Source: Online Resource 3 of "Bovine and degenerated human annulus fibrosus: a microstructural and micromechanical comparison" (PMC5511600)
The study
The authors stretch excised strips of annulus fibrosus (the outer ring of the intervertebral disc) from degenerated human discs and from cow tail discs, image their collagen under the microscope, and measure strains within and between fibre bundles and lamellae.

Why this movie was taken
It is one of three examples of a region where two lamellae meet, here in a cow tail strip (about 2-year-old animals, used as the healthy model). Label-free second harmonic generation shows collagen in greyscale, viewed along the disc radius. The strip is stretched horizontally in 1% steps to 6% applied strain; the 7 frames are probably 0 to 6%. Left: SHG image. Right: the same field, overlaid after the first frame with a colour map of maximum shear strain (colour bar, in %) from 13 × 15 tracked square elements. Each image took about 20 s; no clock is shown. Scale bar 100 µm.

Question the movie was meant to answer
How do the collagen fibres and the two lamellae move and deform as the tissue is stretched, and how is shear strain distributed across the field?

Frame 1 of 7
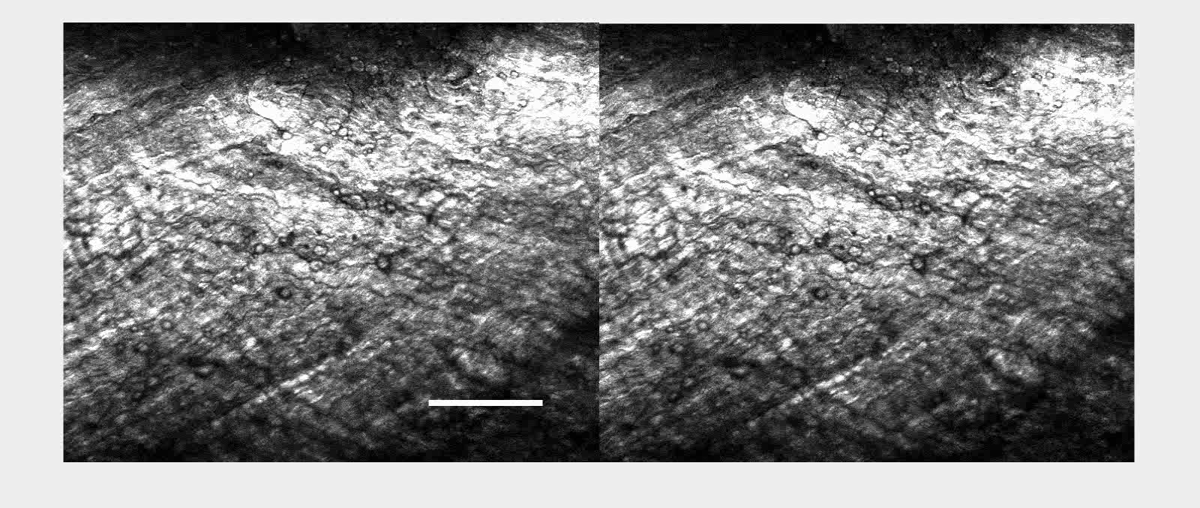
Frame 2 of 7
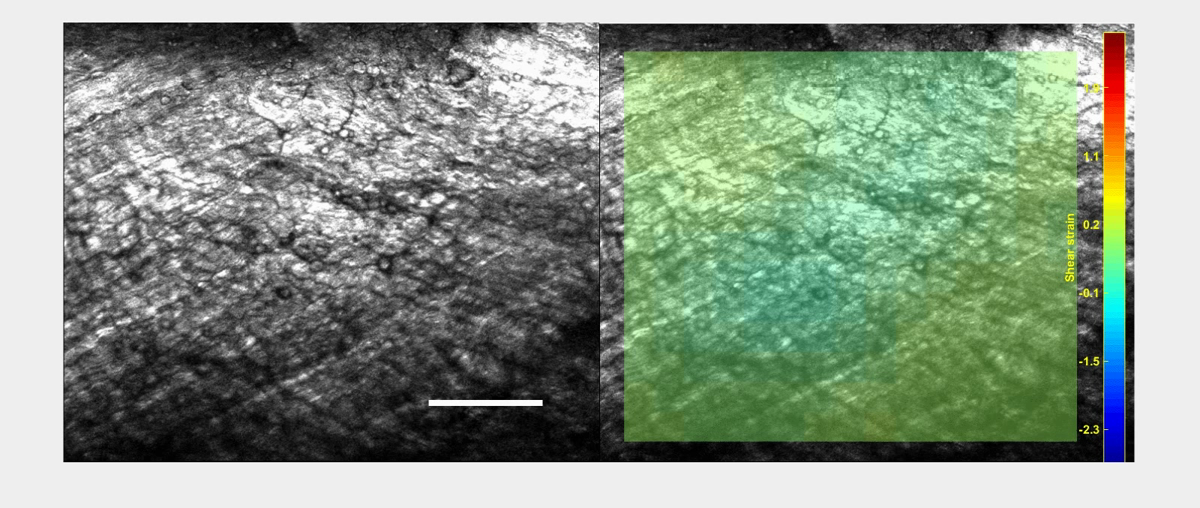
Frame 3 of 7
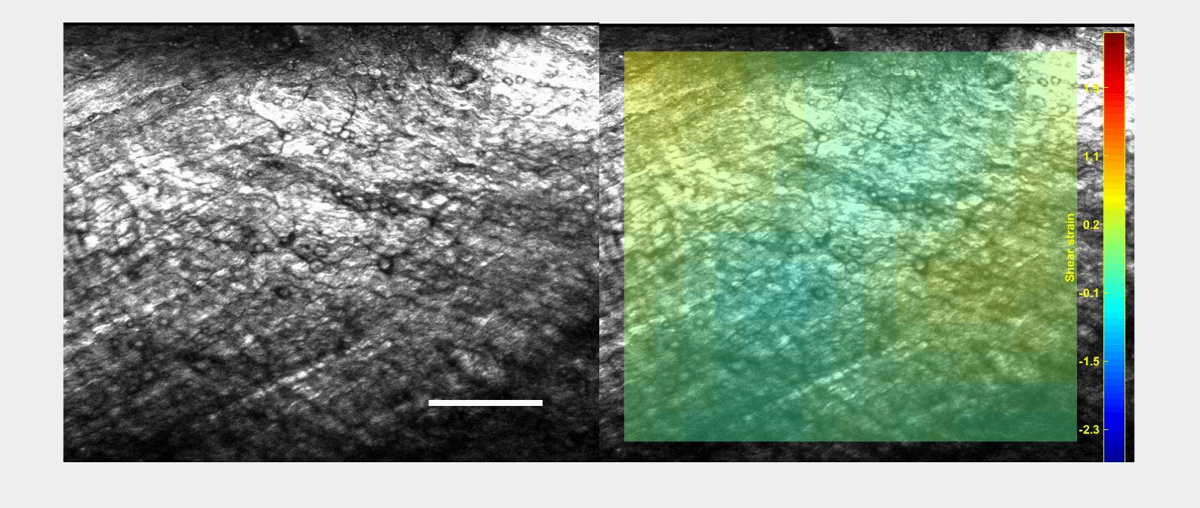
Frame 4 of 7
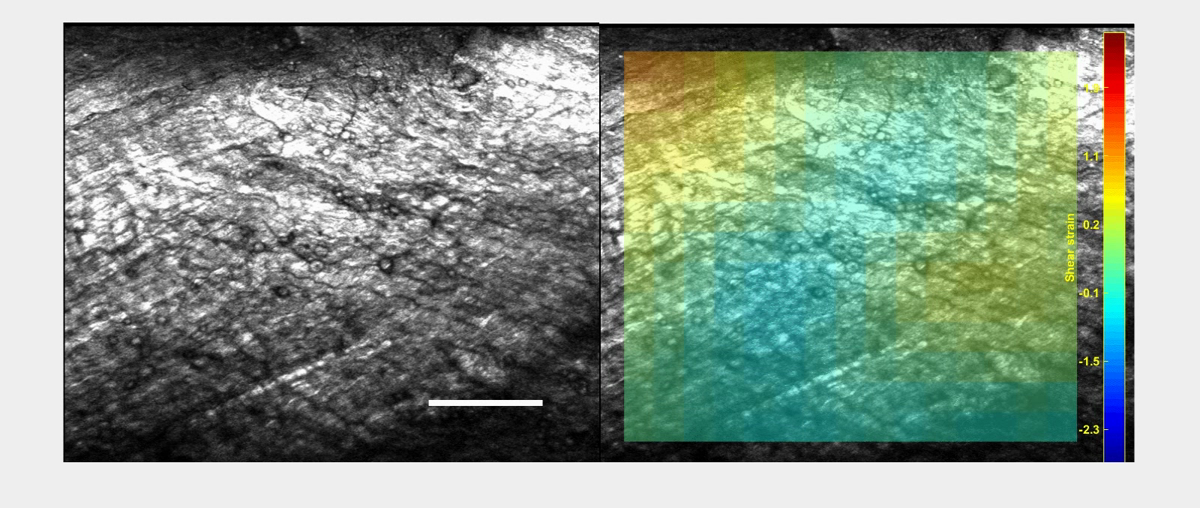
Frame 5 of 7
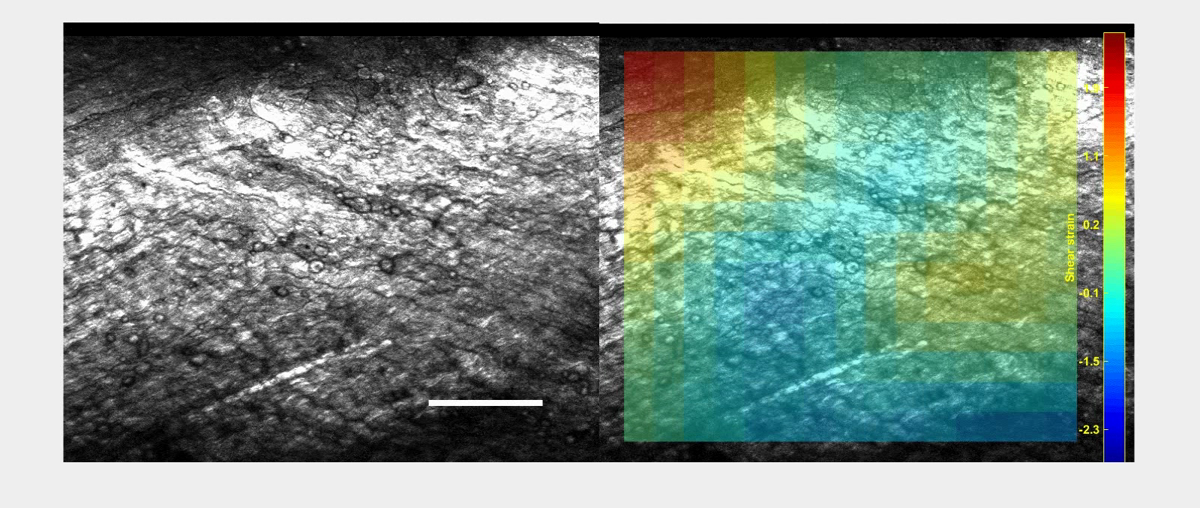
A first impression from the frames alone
Much of the apparent fibre reorientation may be tissue rotation plus nearly affine deformation; reduced lengthening is the anomaly. The notes measure the rising bundle swinging from about 24° to 17° while the whole field turns nearly 3° in the same sense. A rough calculation with 5% lengthening and 11% local narrowing takes a 24° line to about 21°. Adding the field rotation gives about 18°, close to what is seen. No special mechanism of fibre rotation is therefore required. The same calculation predicts about 2.5% lengthening of that line, but about 1% was measured, while the descending bundle lengthens about 5% against an affine value nearer 3%. The rising bundle may be stiffer or slipping in its matrix, and the crimped descending bundle more compliant. The length differences are small and near measurement error.

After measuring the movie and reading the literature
Stretched disc bundle mostly follows its surrounding tissue
In one field of stretched cow disc, the one bright fibre bundle traced turns as the tissue beside it does, and its small lengthening lies within a steep strain gradient, so a stiff or slipping bundle is not needed to explain it.

Limits first. This is one field. One bundle was ridge-traced, slip below patch size was not tested, and texture orientation in the other two movies does not support the angle result.

When a strip of annulus is pulled, an oblique bundle can swing toward the pull simply because surrounding tissue lengthens, narrows and turns. The first reader proposed this for the swing, but saw anomalies in length that might mean a stiff or slipping rising bundle and a compliant descending one.

The swing is as described. The rising bundle falls from 24.4° to 17.7° (±1.4°) in even steps. Tissue beside it, with the bundle left out, predicts 17.9°. The field turns 2.6° overall and 3.1° near the bundle. No extra turning of this bundle is needed. Texture across the field agrees on average with the tracked warp (median -0.4 to +0.3°), but steep fibres at the finest scale turn 1.5-4° more, perhaps because horizontal streaks grow, perhaps really.

The low lengthening is real, about 1%, against 3.3% from the whole-field average. But strain is steeply graded. Along the same direction, tissue above lengthens 2.9% and tissue below only 0.4%; strips fall from 3.7 to 0.3% with the bundle part-way. A bundle stiffer than both neighbours should be a clear minimum. A 2% deficit added to synthetic images was detected, so one that large is unlikely. Yet the bundle lies 0.7% below the joint flank fit, and the finest patches show a shallow dip within error; a small deficit remains possible. No displacement jump is visible at 10-px resolution.

All 3 of 3 bundles examined lie within the range of their flanks, the wavy one at its edge (5.9% against 4.6 and 5.9%). Over 290 overlapping lines, strain differs from flanks by -0.02% median (spread 0.69%), against a spread of 2.60% about the global gradient. The first reader's anomaly is therefore mostly explained by using one average gradient. Hand tracing with 2-px errors could not resolve it.

In the human movie, lengths match flanks over 262 overlapping lines, but texture turns 2-4° beyond the warp. Cow movie 1 was not testable for length, and its 10 texture sites also over-turn.

The paper already reports realignment, lengthening and no sliding between lamellae here, and typical cow intra-bundle strain of 1.6-2%. Affine tests exist in other tissues, with mixed results. What is added is a local check on one field. Why its strain is graded is untested.

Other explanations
1. Bundle stiffer than both neighbours: about 10%. Predicts a local strain minimum. The lower flank lengthens less than the bundle (0.4 against 1.1%), and a 2% deficit would have been seen. A deficit of about 0.7% or less is not excluded. A stiffer whole lower region is also not excluded.
2. Bundle slipping in its matrix: about 5%. No jump in along-fibre displacement in 10-px strips; no synthetic slip control was run, and sub-pixel slip could be smoothed away by patches of 7-16 px half-width.
3. Descending crimped bundle more compliant than its neighbours: about 10%. 5.9% against 5.2% in the joint flank fit, equal to one flank; strip errors are 0.5-1.4%.
4. Tracing error: 2-px errors at all ends give about ±2.3% on the rising bundle, so hand tracing could not separate 1% from 2.5%; patch tracking can.
5. Fibres turning more than affine: about 20%. The overall median difference from the warped first frame is -0.4 to +0.3°, IQR about ±4°; for steep fibres the sign depends on which frame selects sites at three of four scales, but not at the finest. High-frequency streak anisotropy rises from 1.72 to 2.53 over the movie, which may contribute.

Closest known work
Nearest: PMC5511600 (source, opened). Same data; realignment, lengthening and no sliding between lamellae are stated. Left as new: only the local affine comparison and the strain profile across one bundle.
PMC7966723 (passages opened): mouse skin SHG under tension; realignment is less than affine; it also says tendon, bovine pericardium and mitral leaflets were found affine. Same kind of test, other tissues.
PMC11336155 (passages opened): mouse skin, affine prediction overestimates realignment.
PMC10718642 (passages opened): rat disc annulus in compression, fibril rotation and strain by X-ray; no affine test in the passages read.
Vergari et al. 2016, cited by the source, was not found in the open search and not opened; it may contain related cow-tail measurements.

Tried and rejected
A check returned nothing (apparently a time-out); faster tracking replaced it. Structure-tensor turning at fixed sites exceeded local affine by about 3.6-7° for fibres above 8°; the warped-frame control removed the overall bias but not the fine-scale excess in steep fibres, so this is set aside, not disproved. Movie 1 tracking kept 783 of 1902, then 531 of 1339 patches. A check stopped on an image-size error in movie 2; completed in a check. The published colour map was not used as a measure: tick labels are uneven and maximum shear is shown negative although the formula is half the difference of ordered eigenvalues. Not done: synthetic slip control, smaller injected deficits, independent ridge tracing of the descending bundles or of bundles in the other movies.

